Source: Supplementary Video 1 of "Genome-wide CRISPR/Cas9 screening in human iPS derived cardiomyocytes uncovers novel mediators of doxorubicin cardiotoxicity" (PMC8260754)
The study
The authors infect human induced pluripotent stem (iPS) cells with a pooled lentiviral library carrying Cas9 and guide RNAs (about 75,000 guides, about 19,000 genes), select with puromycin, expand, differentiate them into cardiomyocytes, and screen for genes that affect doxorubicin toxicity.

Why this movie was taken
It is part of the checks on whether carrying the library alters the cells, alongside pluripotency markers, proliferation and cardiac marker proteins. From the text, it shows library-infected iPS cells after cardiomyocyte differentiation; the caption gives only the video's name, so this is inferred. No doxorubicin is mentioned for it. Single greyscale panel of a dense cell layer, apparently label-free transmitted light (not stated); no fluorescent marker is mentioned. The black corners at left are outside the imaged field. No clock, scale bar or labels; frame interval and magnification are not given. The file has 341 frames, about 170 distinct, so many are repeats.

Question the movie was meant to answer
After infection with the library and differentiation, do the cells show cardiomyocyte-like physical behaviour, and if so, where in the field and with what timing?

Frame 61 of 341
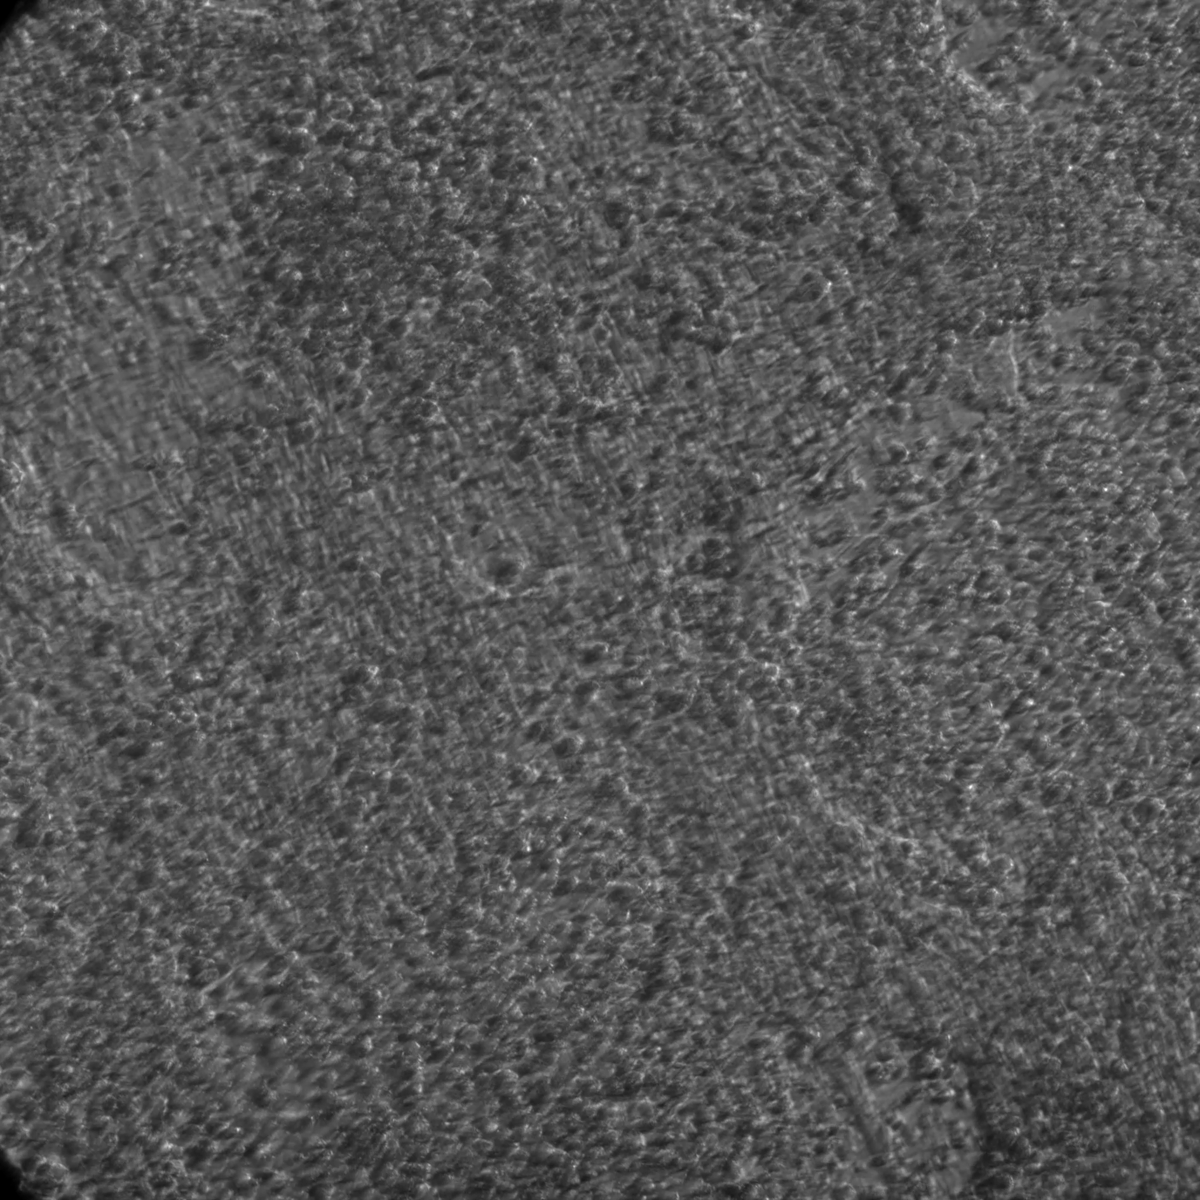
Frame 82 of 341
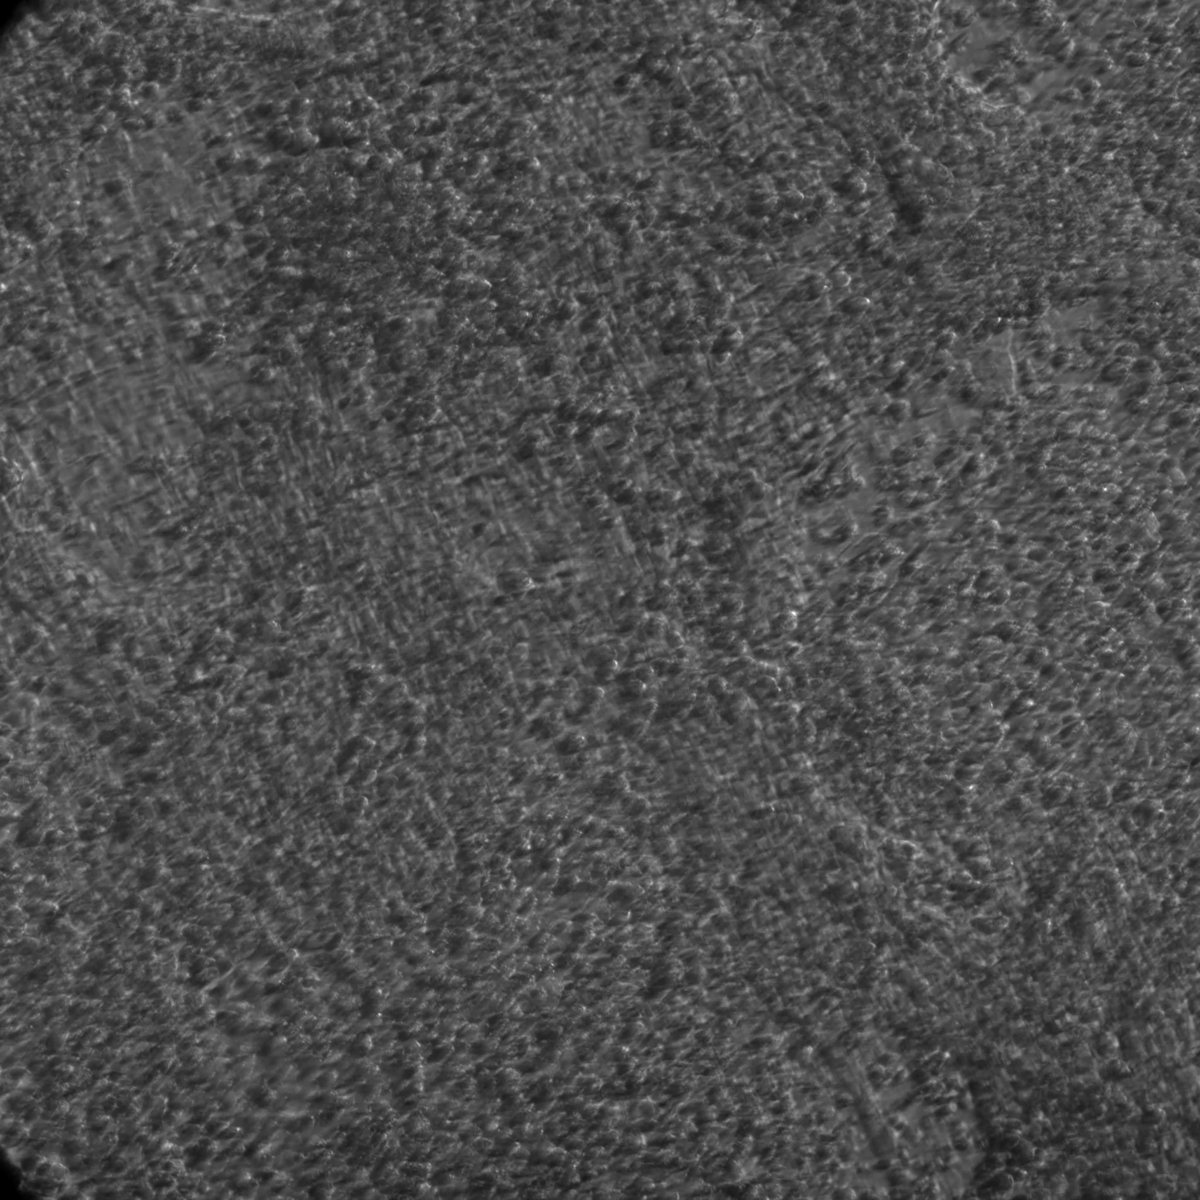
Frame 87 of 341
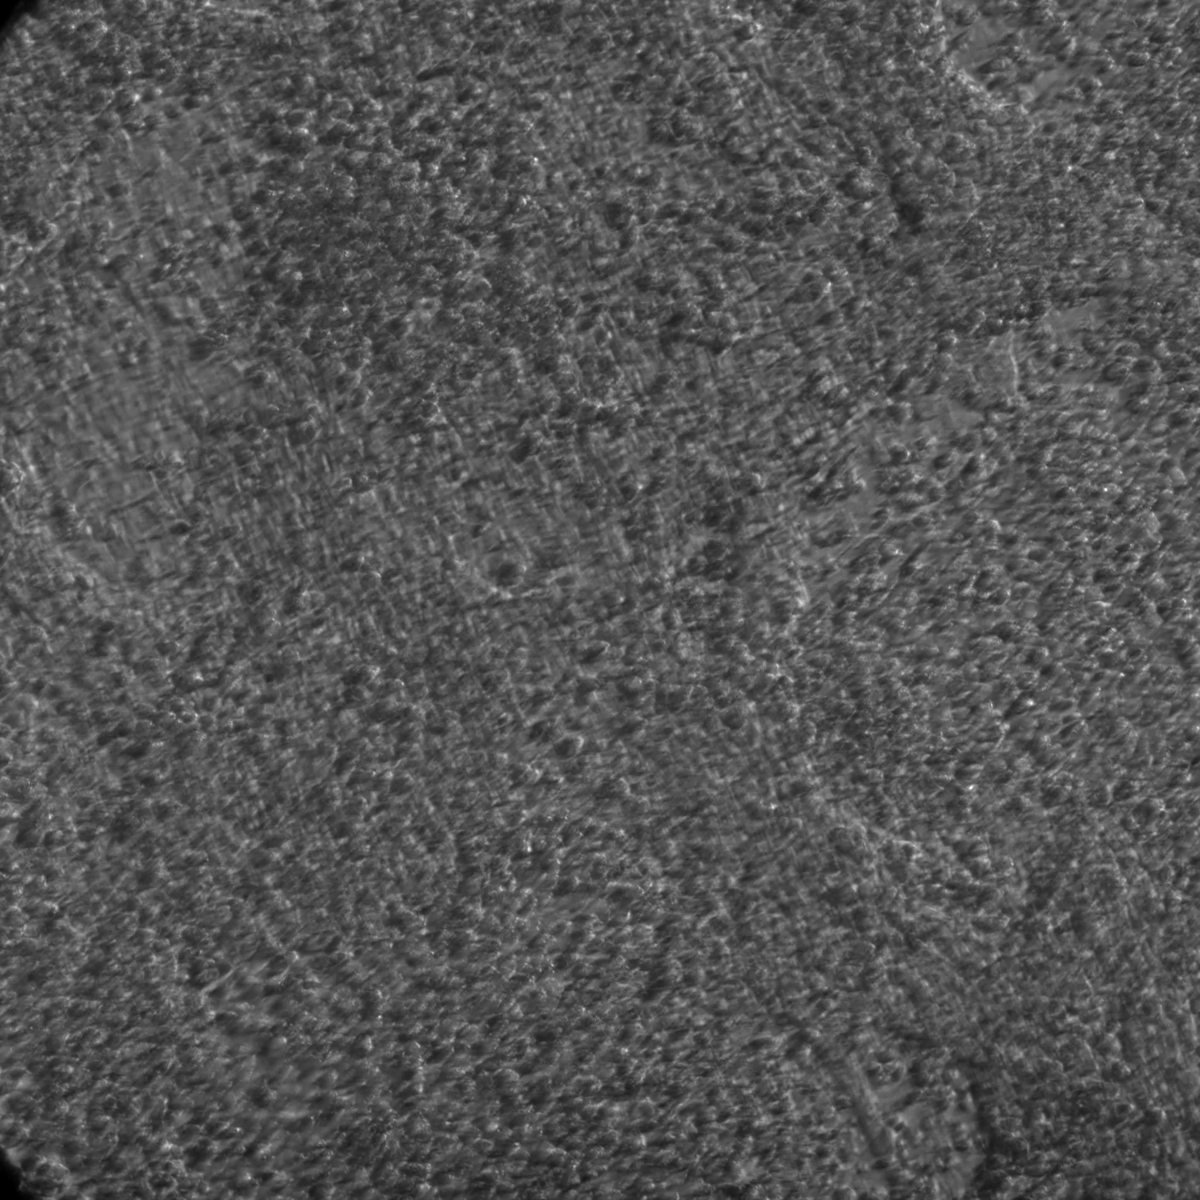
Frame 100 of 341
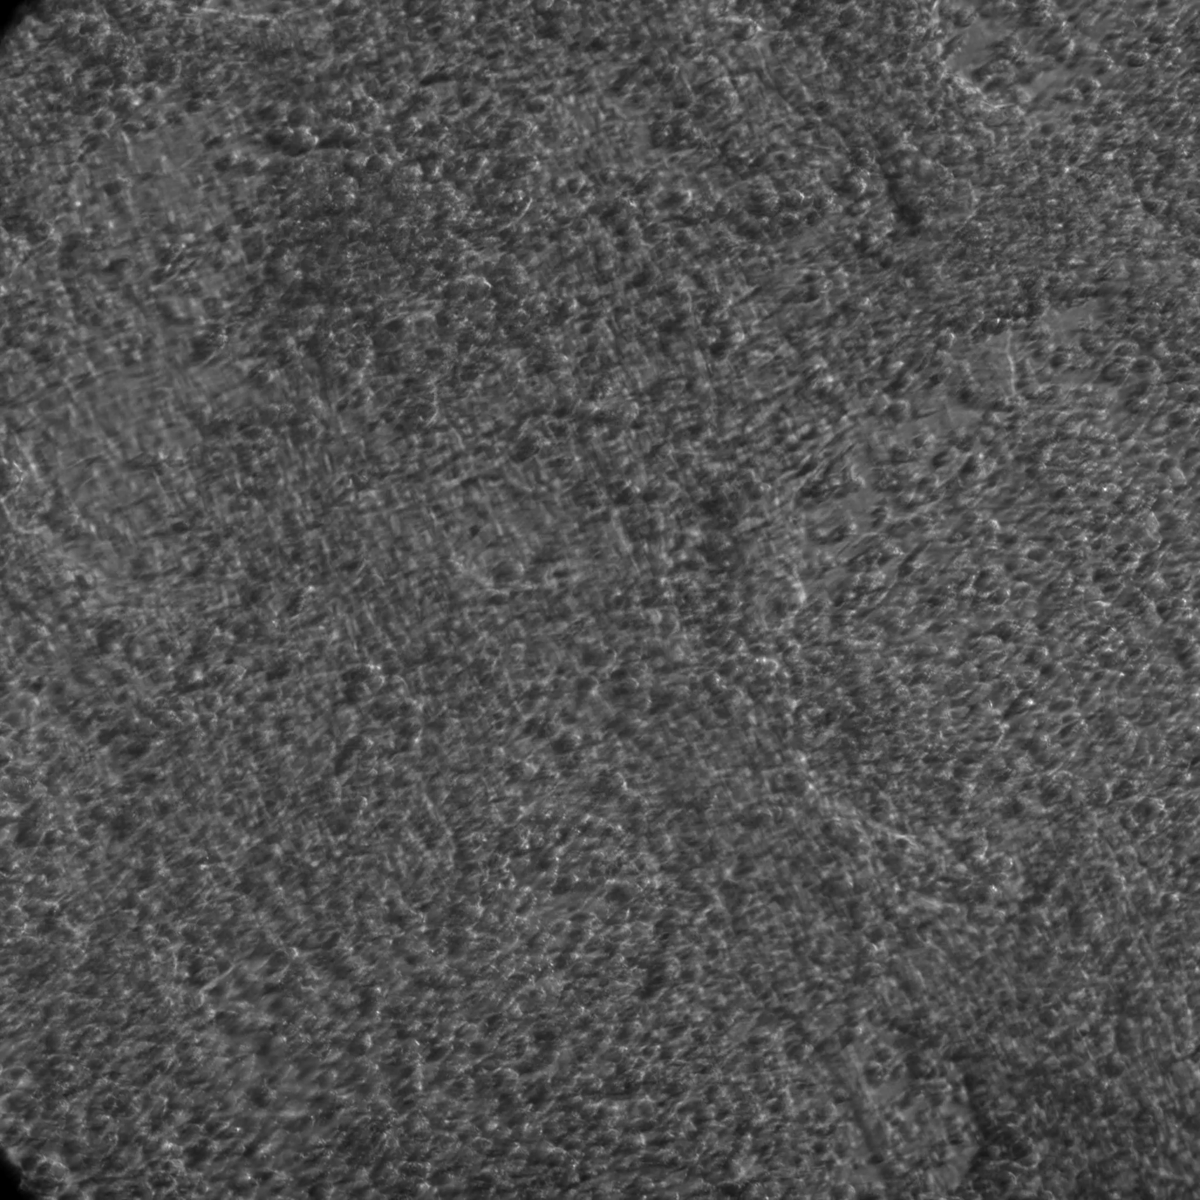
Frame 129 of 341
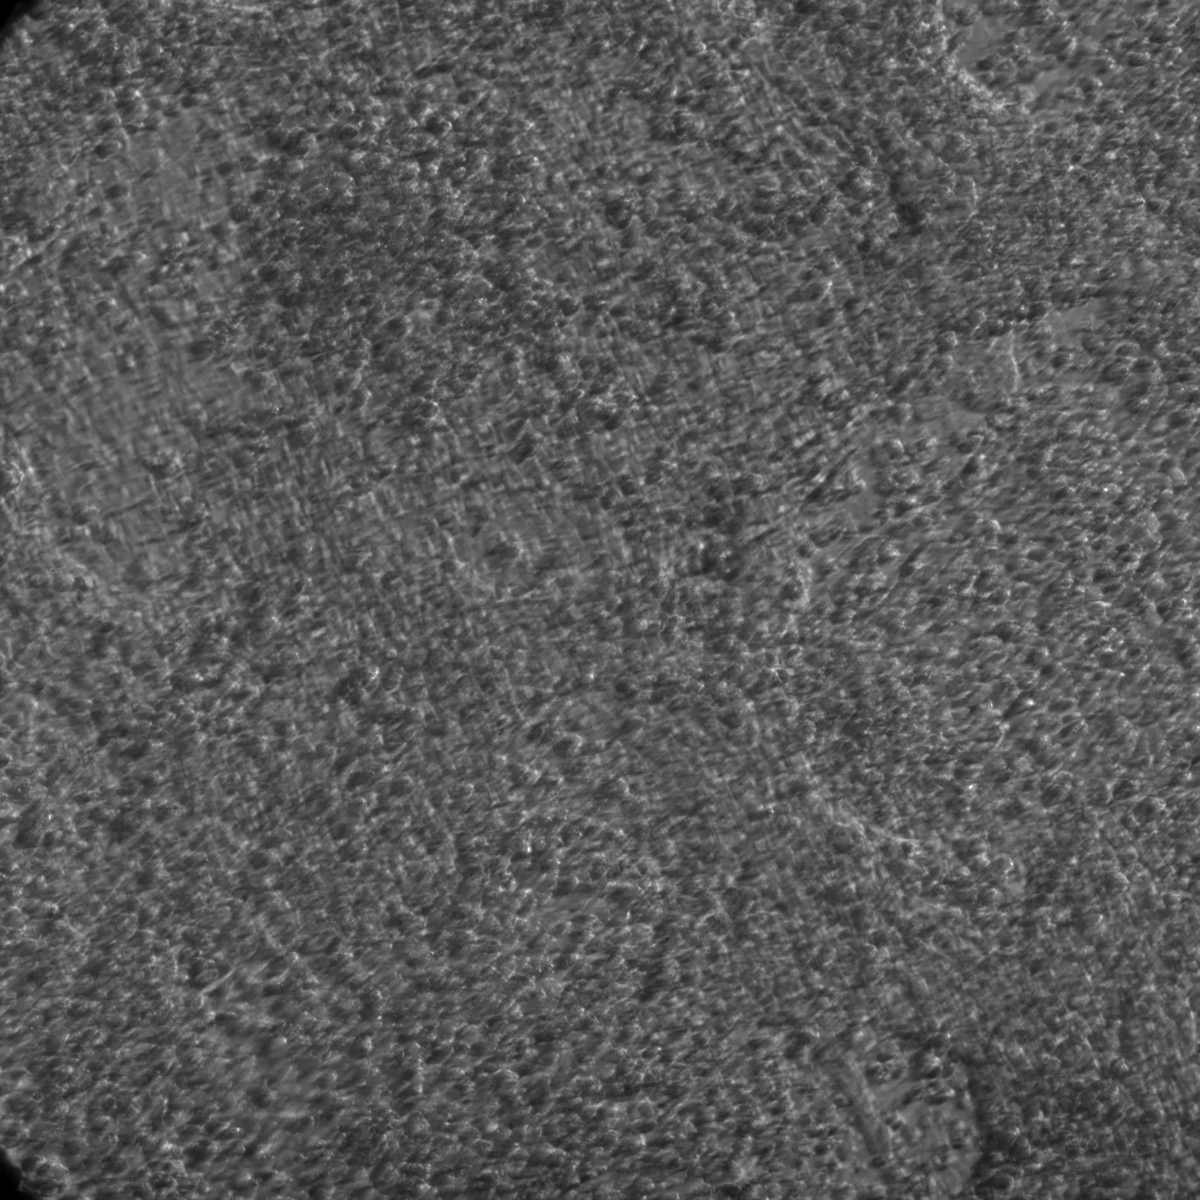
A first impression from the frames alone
Lone lower-right beat, late central beat, then a second lower-right beat. Seen: the lower-right patch shortens at 70 and is half recoiled at 74 with the centre still relaxed. The centre contracts by 78, and the patch shortens again by 82, about 13 file frames after its first. No other beat does this. Inference: either a slow one-way pass and return through a weak link (echo-like re-entry), or block followed by escape of the centre and back-conduction. The centre fired about 26 file frames after its last beat, the same interval as before the centre-led beat at 248, which mildly favours escape at the centre's own interval.

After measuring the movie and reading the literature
Left-edge beat follows a failed lower-right heartbeat wave
In one of 14 beats of a sheet of lab-grown human heart muscle, a contraction in the lower-right patch did not set off the centre on time; a spot at the lower-left edge contracted next, then the centre, and then the lower-right patch a second time after about 60% of its usual interval.

What could not be tested comes first. There is no voltage signal, no view beyond the field, no control movie and no clock, and each image lasts 4-5 file frames. Electrical block and the source of the rescue beat are therefore inferred, from one event.

The reported sequence is real. I mapped local shortening by optical flow, which separates contraction from dragging. The lower-right patch shortens at 70 (3.0%), is half recoiled at 74 with the centre at rest, is relaxed at 78 while the centre is contracted, and shortens again at 82 (2.6%). Its strain pattern at 82 matches an active beat (r = 0.95); at 78 it does not (r = -0.02). Block matching agrees. It is the only short interval of 14.

The interpretation needs changing, because a lower-left corner spot contracts at 74, before the centre. All nine analysis settings show it. Across 14 beats, the lower-right patch was first in seven, patch and corner together in two, the corner ahead of the patch in three, and all zones together in two. In six of the seven patch-first beats the rest followed in the next image; the exception is 70. The 26-frame interval offered for central escape is not specific, since 25.3 frames also precedes the beat at 178.

My reading, at 55%, is that two sources compete: the lower-right beat failed to excite the centre on time, and a left-side wave took over and entered the recovered patch. Supporting it, shortening falls from left to right at 250 and 271, and the patch follows later, as at 82.

Several measurements speak against it. The corner is the only contracted zone in just one beat (95). It also relaxes early in patch-led beats, so it may simply be quick. Patch and corner rise together at 27 and 177, and the corner's 5.0-frame lag behind the patch is the usual one, so a path outside the view, giving loop re-entry, remains possible (25%). Inside the view the bottom strip hardly contracts, so such a path is unseen. Contraction order can also differ from electrical order.

The paper reports only rhythmic contraction; its four main figures and supplement plot no beating. Shifting start sites and spontaneous re-entry are known in rat sheets, and competing pacemakers with blocked beats in models. What remains is one label-free example in human iPS-derived cells, with no evidence linking it to the library. Voltage mapping of a wider field that includes the lower-left edge would decide.

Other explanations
1. Loop re-entry (or a fast link) outside the view: block at the bridge, LR wave round to the corner, then centre, then LR. FOR: corner onset 5.0 frames after LR, as 3.9-5.0 implied by the interpolated onsets of other LR-first beats such as 2.4/7.3 and 45.5/49.9; LR and corner share an image at 27 and 177. AGAINST: the left side leads LR in 3 of 14 beats; the bottom strip inside the view has almost no contracting tissue (28 of 1,740 grid points) and none shortened on average at 70 or 74 (-0.20, -0.18), so any route must lie outside; no second circuit follows. 0.25.

2. Slow pass through the same bridge and return (the first reader's echo). FOR: the centre follows LR, late. AGAINST: the corner contracts before the centre. 0.08.

3. Escape of the centre itself at about 26 frames. FOR: centre interval 25.9 here and before the beat at 248. AGAINST: 25.3 also precedes the beat at 178, where LR and corner lead, so the interval is not specific; the corner leads at 74; left-to-right fall at 250 and 271. 0.07.

4. Passive pulling or file artefact. FOR: LR is visibly dragged toward the centre at 78. AGAINST: LR recoiled at 74 before the pull; active strain pattern at 82; image spacing is even. 0.05.

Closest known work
Nearest: PMC4452796 (opened, passages), calcium mapping of neonatal rat monolayers. Same: several initiation sites that take turns in one sheet, and spontaneous re-entry. Differs: rat cells, calcium signal; the passages read do not describe one failed beat with takeover from a second site and return. Left as new here: only this single label-free example in iPS-derived human cells.

PMC9135279 (opened, passages): pacemaker translocations of more than 500 um between beats on electrode arrays. Same: the leading site jumps. Differs: electrical method; no block in the passages read.

PMC12900431 (opened, passages): competing pacemakers, conduction delay and blocked beats (modulated parasystole) with hiPSC-CM spheroids. Same: mechanism class. Differs: optogenetic stimulation and patient ECG modelling.

PMC7511828 (opened, passages): hiPSC-CM sheets, contraction starts at multiple sites although excitation spreads from one. A caution against this reading.

PMC7210299 (opened, passages): hiPSC-CM coupling; cites unidirectional block and re-entry in cultured layers.

PMC5874259 (not opened; listing): source-sink block at an isthmus.

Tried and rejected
Duplicate, dropped or out-of-order images: holds are even and image 74 has no close twin. Passive pull for the second LR beat: rejected by strain pattern. Choice of reference or window as the cause of the corner signal: rejected, 9 of 9 settings agree. A contracting route along the bottom of the view: looked for, not found. Whole-image brightness as a beat marker: drifts, not used. Phase correlation failed on a library argument, replaced by template matching. Direction of spread inside image 78 cannot be read, all zones being at 0.8-0.9 of peak. Seconds, speeds and beat rate: not recoverable.

